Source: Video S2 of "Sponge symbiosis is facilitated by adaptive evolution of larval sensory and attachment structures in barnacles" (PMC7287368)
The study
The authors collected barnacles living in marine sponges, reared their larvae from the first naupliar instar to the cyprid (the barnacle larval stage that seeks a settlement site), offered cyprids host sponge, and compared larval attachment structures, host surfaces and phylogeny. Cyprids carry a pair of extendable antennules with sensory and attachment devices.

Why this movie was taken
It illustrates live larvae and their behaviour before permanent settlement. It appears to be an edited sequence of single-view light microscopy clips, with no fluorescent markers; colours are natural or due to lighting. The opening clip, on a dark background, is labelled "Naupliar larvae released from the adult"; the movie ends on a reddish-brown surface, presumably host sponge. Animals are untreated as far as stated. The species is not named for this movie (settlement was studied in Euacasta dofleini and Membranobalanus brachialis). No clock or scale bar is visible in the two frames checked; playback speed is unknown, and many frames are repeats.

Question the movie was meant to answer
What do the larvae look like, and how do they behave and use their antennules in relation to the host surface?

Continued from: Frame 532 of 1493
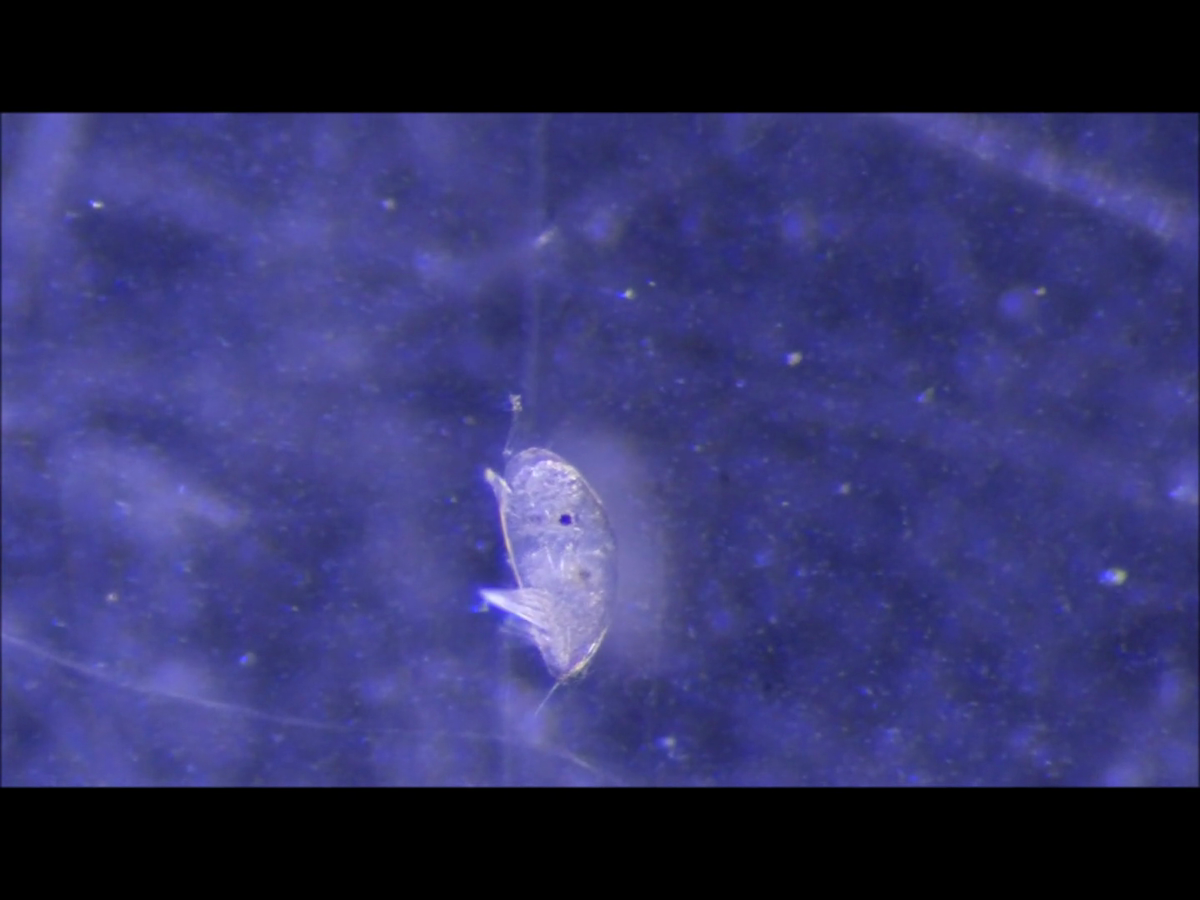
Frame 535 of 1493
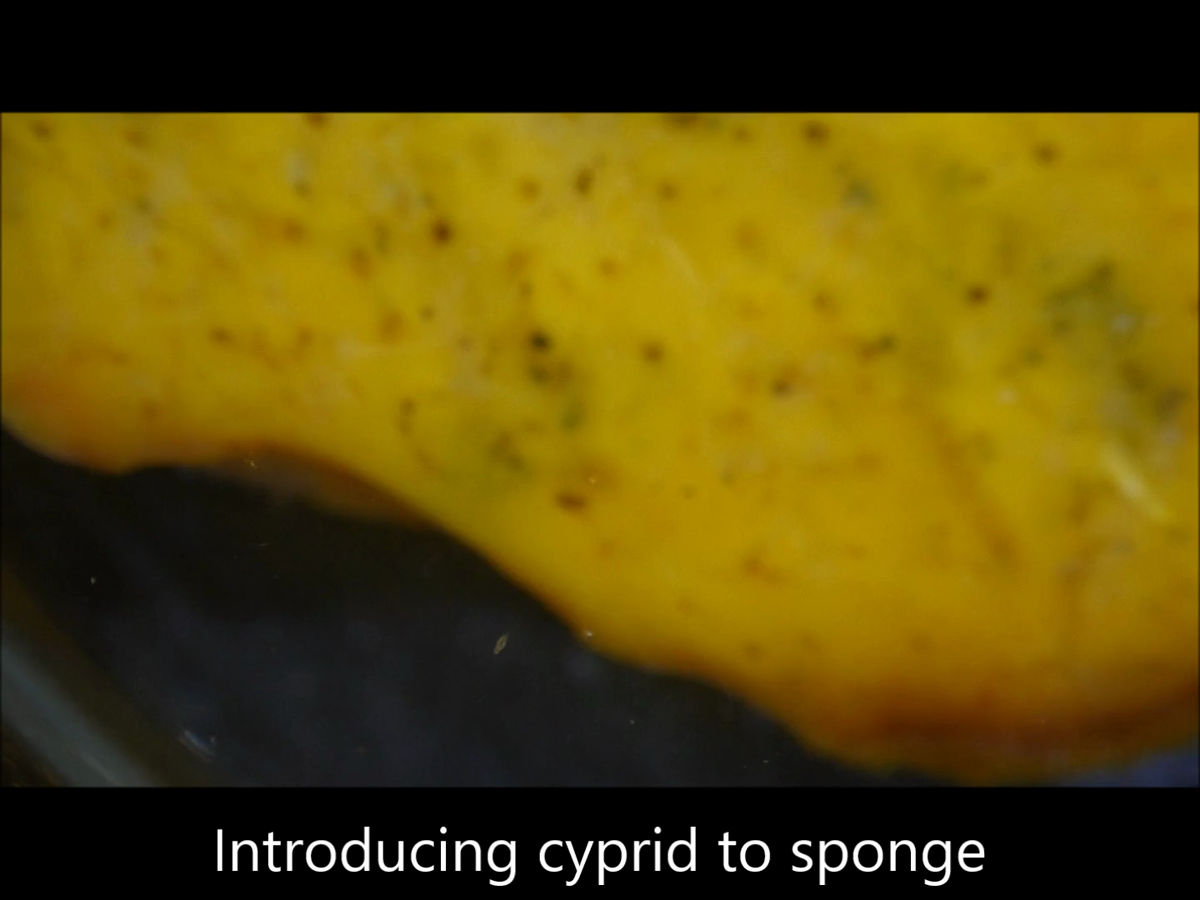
The cyprid now has a living host within reach: the movie cuts to a new clip captioned "Introducing cyprid to sponge", so this need not be the larva seen before. A small, pale, spindle-shaped body in the water just off the sponge margin has the right outline for a cyprid, but its antennules and limbs are too small to resolve. It is not touching the sponge, and one view cannot show whether it is swimming, sinking or resting on the dish.

The sponge is a very different target from the dish. In sponges generally, a thin, soft cell layer covers the body, inhalant pores draw in water, and spicules and chemicals often deter settlers. The dark spots here may be pores, but could be embedded debris or algae. A cyprid nearby could encounter dissolved host cues and feeding currents before contact, although neither is visible. No attraction or exploration can be claimed yet.

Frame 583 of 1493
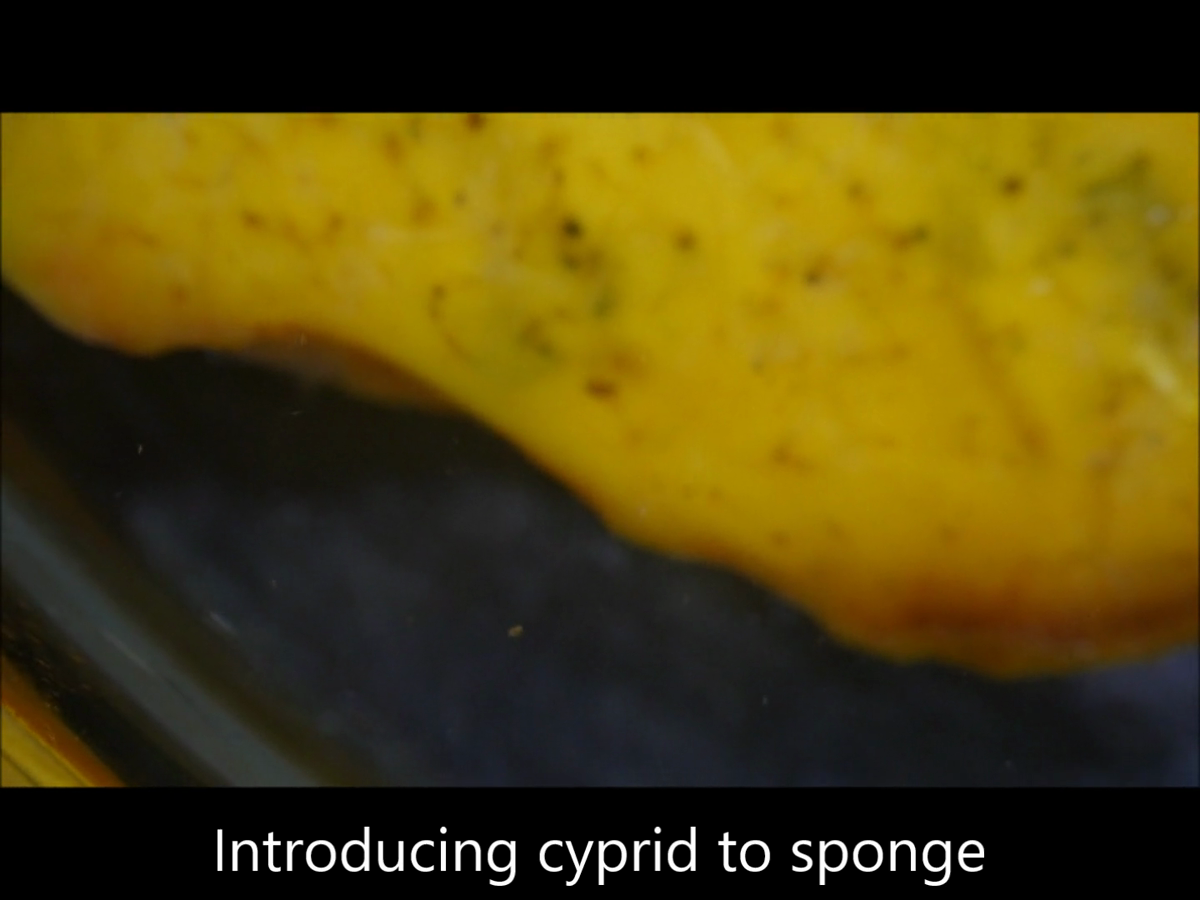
The cyprid holds its place off the sponge, then moves away from it, so this first approach brings no visible contact. For most of the interval the larva keeps the same spacing from the sponge margin while the sponge, debris and larva shift together, which reflects movement of the camera or dish. Late on it abruptly travels about four body lengths away, against that shift and roughly along its long axis. Neighbouring specks stay in step with the sponge, so simple lag of a suspended larva does not explain the move.

The burst is probably swimming by the thoracic limbs, as in the stop-and-go movement seen earlier, although a local water jet remains possible and the limbs are unresolved. The larva then looks shorter, probably because it has turned or tilted. Moving away need not mean rejection: cyprids commonly swim in short bouts, and one departure cannot show whether host cues or sponge currents influenced it.

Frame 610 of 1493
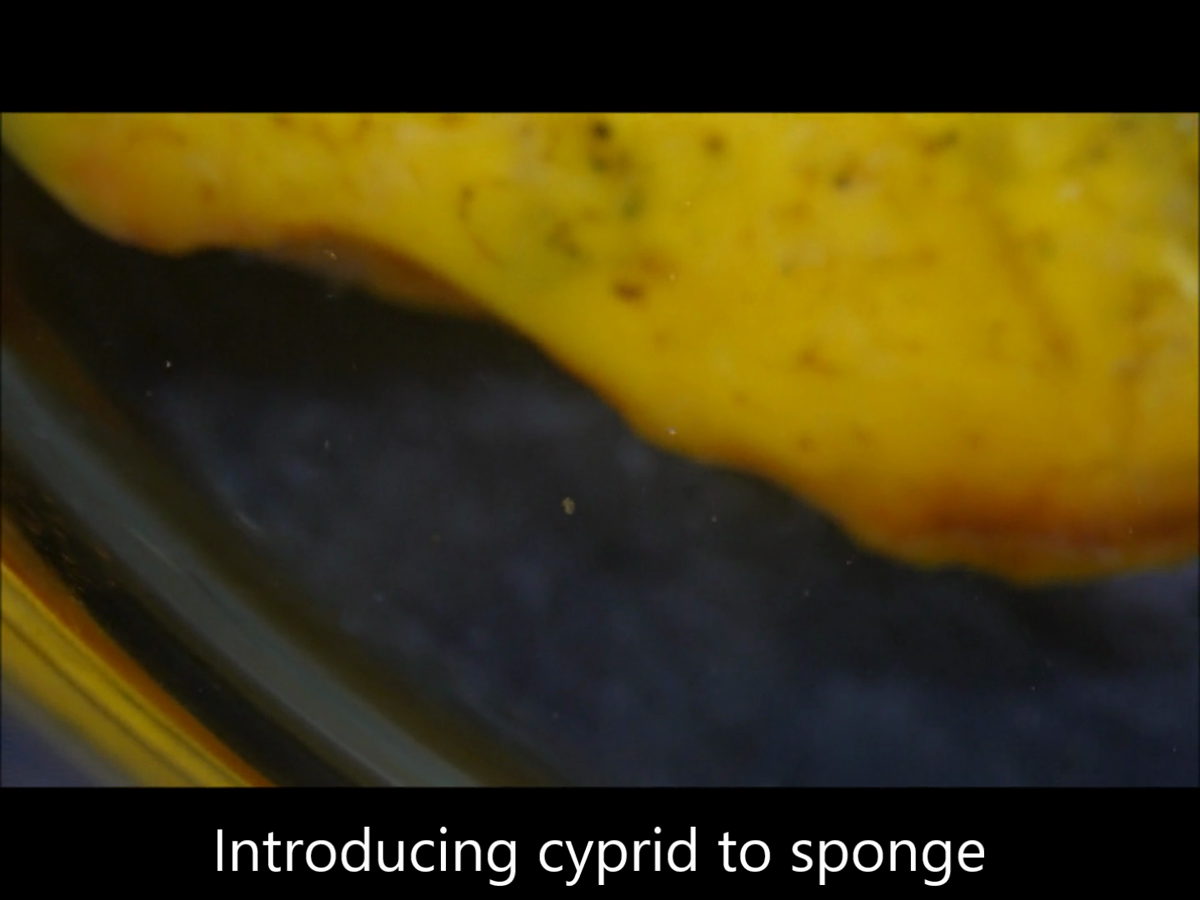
The cyprid turns back toward the sponge in small advances, recovering part of the distance it had just covered going away, yet still makes no visible contact. Much of its apparent travel is the whole scene shifting, but measured against marks on the sponge the larva gains about one and a half body lengths toward it. It advances a little early on, nearly holds station in the middle, then gains ground again at the end. Its outline stays short and changes from lying across the view to lying lengthwise, so the body has probably turned while tilted.

Specks away from the margin largely move with the scene and do not share this approach, and a passive larva should lag behind a moved dish rather than run ahead of it. Weak thoracic-limb strokes are therefore likely, although local water motion, including the sponge's own feeding current, could contribute. The limbs and antennules are unresolved. The return weakens any reading of the earlier departure as rejection, but one reversal is not evidence of attraction, since short bouts of swimming in varied directions would look the same.

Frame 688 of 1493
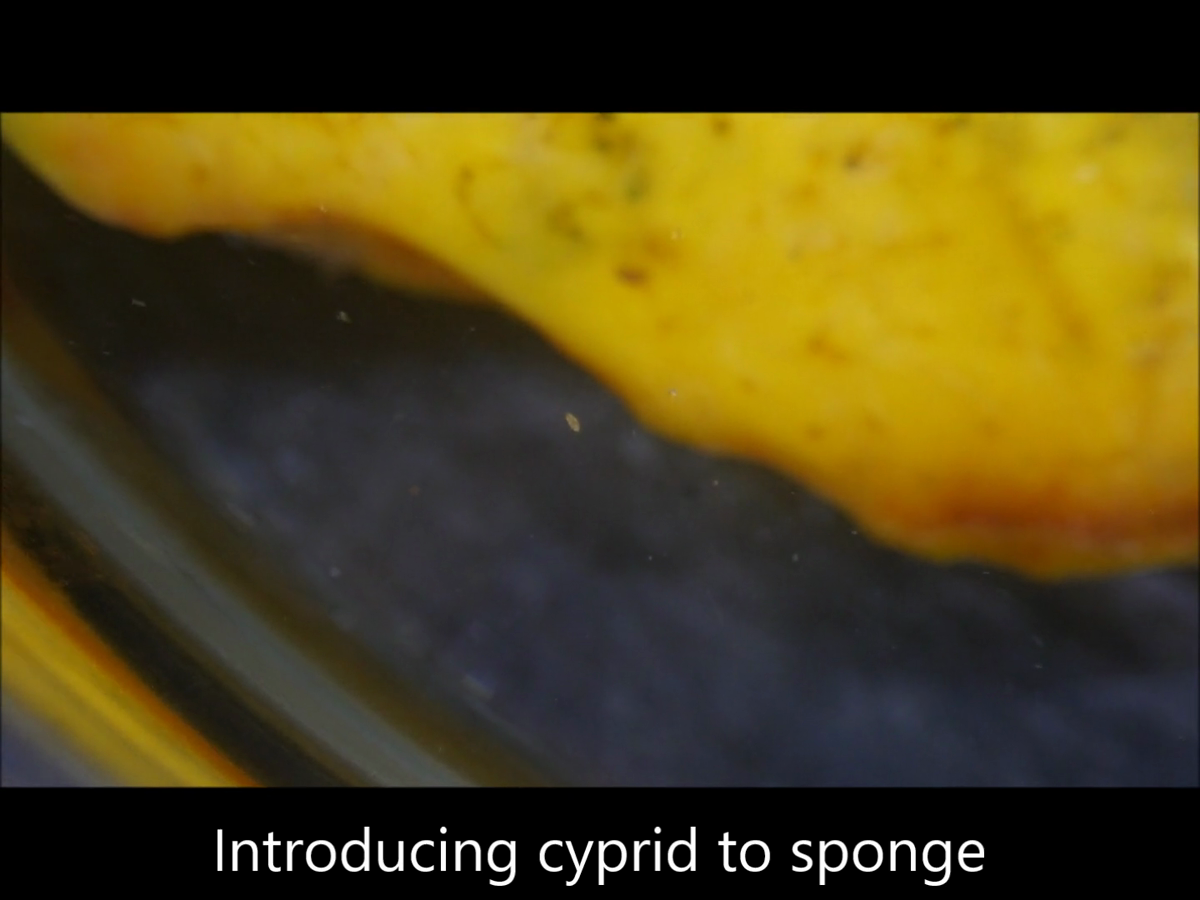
The cyprid closes on the sponge in a slow, fairly steady glide, roughly halving the gap to about two body lengths, but still makes no visible contact. Measured against a mark on the sponge it moves about three body lengths, with little progress at the very end. Its outline lengthens early on as it levels out, and its long axis then points obliquely without obvious tumbling.

This approach looks more passive than the earlier burst. Several suspended specks now drift the same general way, and one appears to travel farther than the larva. Moving water is therefore probably carrying the cyprid at least partly, which weakens the active reading of the previous return. The flow could be residual dish circulation or the sponge's feeding current; because specks away from the nearest margin drift too, dish circulation seems at least as likely. Thoracic strokes may add to the approach, but no limbs are resolved. The interval shows delivery toward a host, not attraction or choice.

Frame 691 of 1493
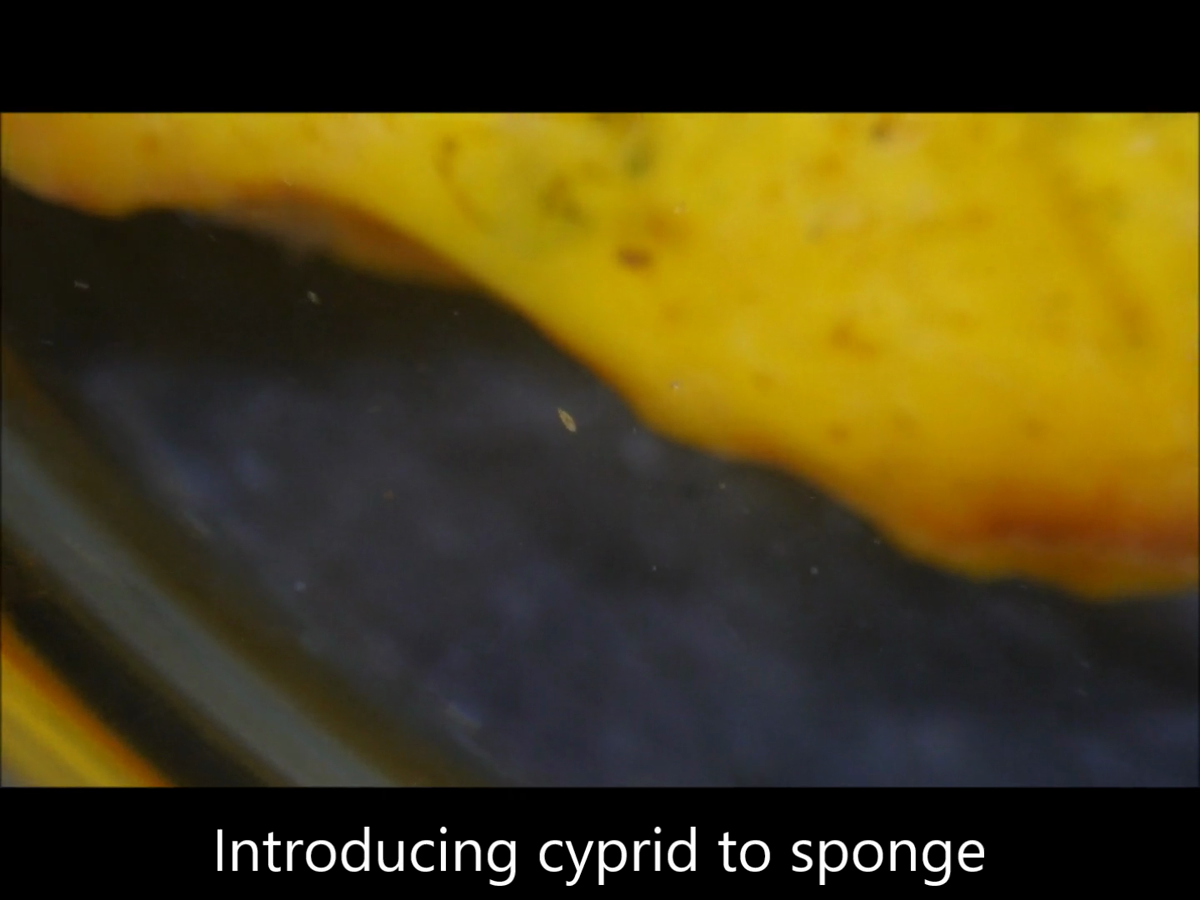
The cyprid makes no detectable move of its own here, and it is still about two body lengths off the sponge without touching it. The view enlarges by roughly a tenth, which spreads the larva, the suspended specks and the marks on the sponge apart by about the same proportion. Once that is allowed for, the cyprid keeps its place and its oblique posture.

This extends the lull at the end of the glide, but only three frames have passed, too few to tell a real stop from slow drift. Nor does holding position imply antennular grip, because the nearby specks, which have no means of attaching themselves, keep their places just as well. The cyprid could be coasting in nearly still water or resting on the dish. Its antennules and thoracic limbs remain unresolved, so there is still no evidence of surface testing or of a response to the host.

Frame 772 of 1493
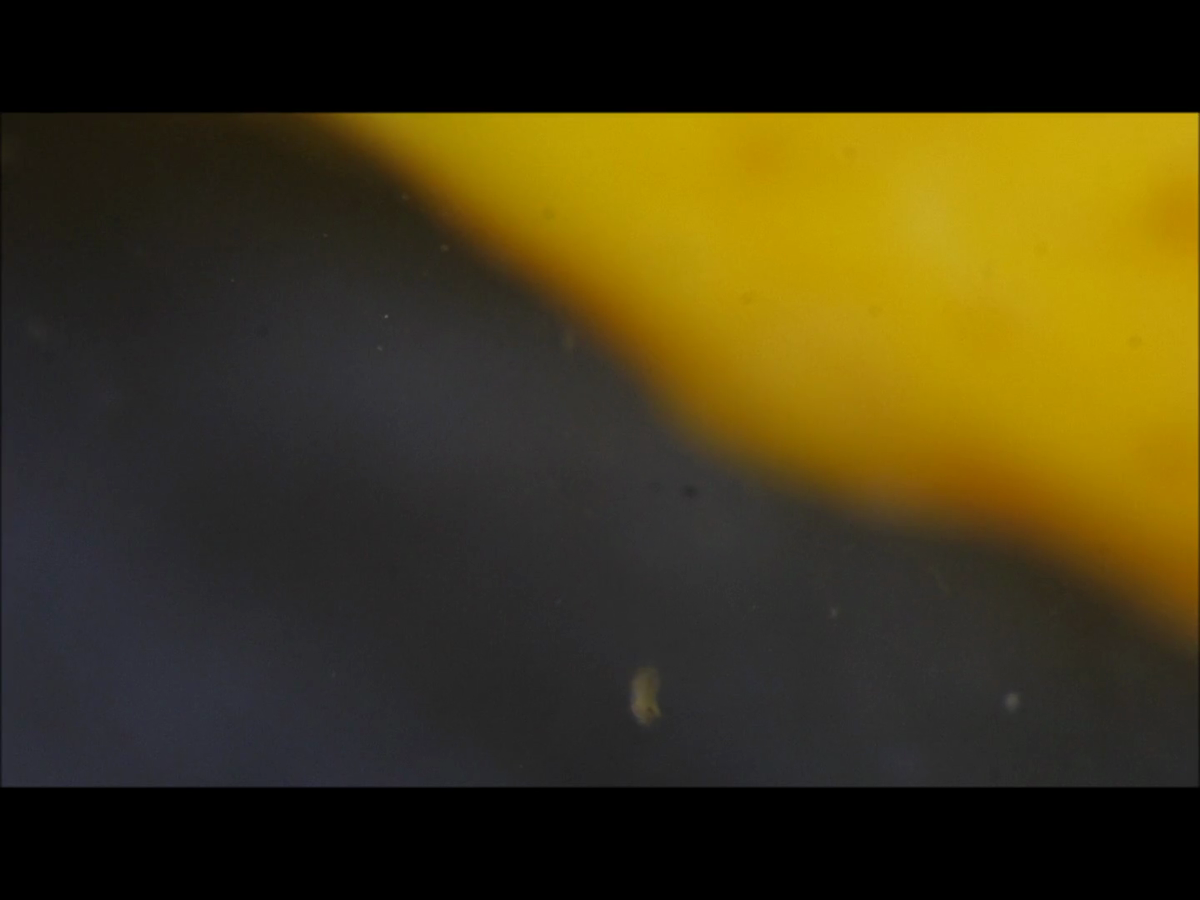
The cyprid breaks its lull with two bursts that carry it away from the sponge, with a drifting pause between them. Allowing for the view roughly doubling in magnification, the gap grows from about two body lengths to nearly five, most of it in the second burst. In the first burst the larva smears along its own long axis. It then shows a short, rounded outline that lengthens again, so it has probably turned. During the pause it drifts slowly the same way as a suspended speck, roughly parallel to the margin, which makes gripping or resting on the dish unlikely. Finally it darts about three body lengths while the sponge stays put.

Thoracic-limb swimming best explains the bursts, although no limbs are resolved. A dark spot near the rounded end is probably a compound eye. It suggests that the front pointed along the sponge margin, neither toward nor directly away from it, so the larva must have steered outward as it made the last dart. The blurred sponge may lie at another depth, so the gap is only a projection. With no visible contact, these departures are not evidence of host rejection.

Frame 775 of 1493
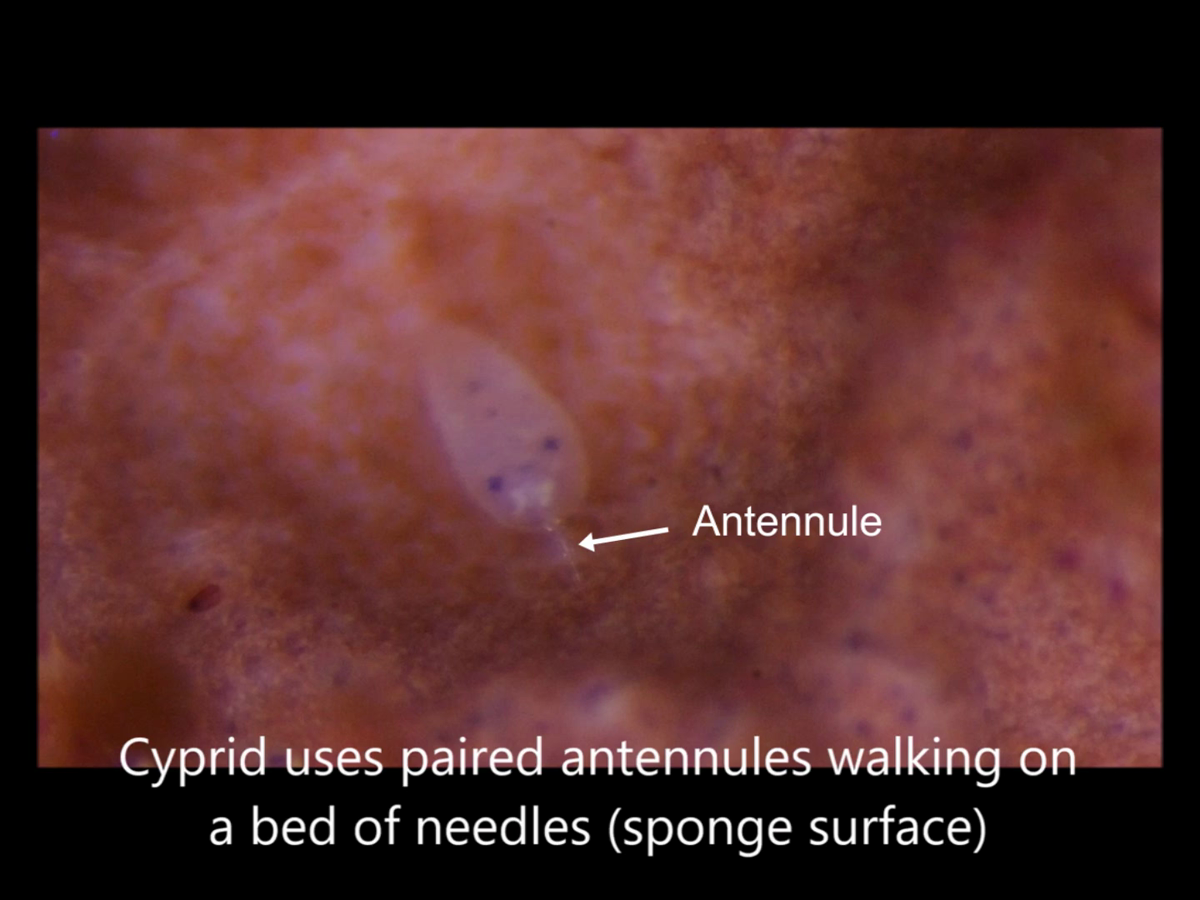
The cyprid is now over its host, with an antennule reaching ahead toward the sponge. The movie cuts to a new clip, so the landing itself is not shown, and neither larva nor sponge need be the same as before. The caption says the larva walks on its paired antennules, but this is a single posture: only one antennule is clearly resolved, and neither a step nor tip contact can be seen yet.

Two dark spots, one on each side near the front, strengthen the compound-eye reading and show that the larva is seen roughly along its dorsoventral axis. No thoracic limbs show outside the tapered carapace, consistent with their being tucked away during walking.

In other cyprids, the antennules step alternately, each sticking temporarily by a terminal disc while setae taste and feel the surface. The caption's "needles" are presumably spicules, whose projecting tips could leave such a disc little flat area to grip. The grainy surface fits that, but individual spicules are not resolved.

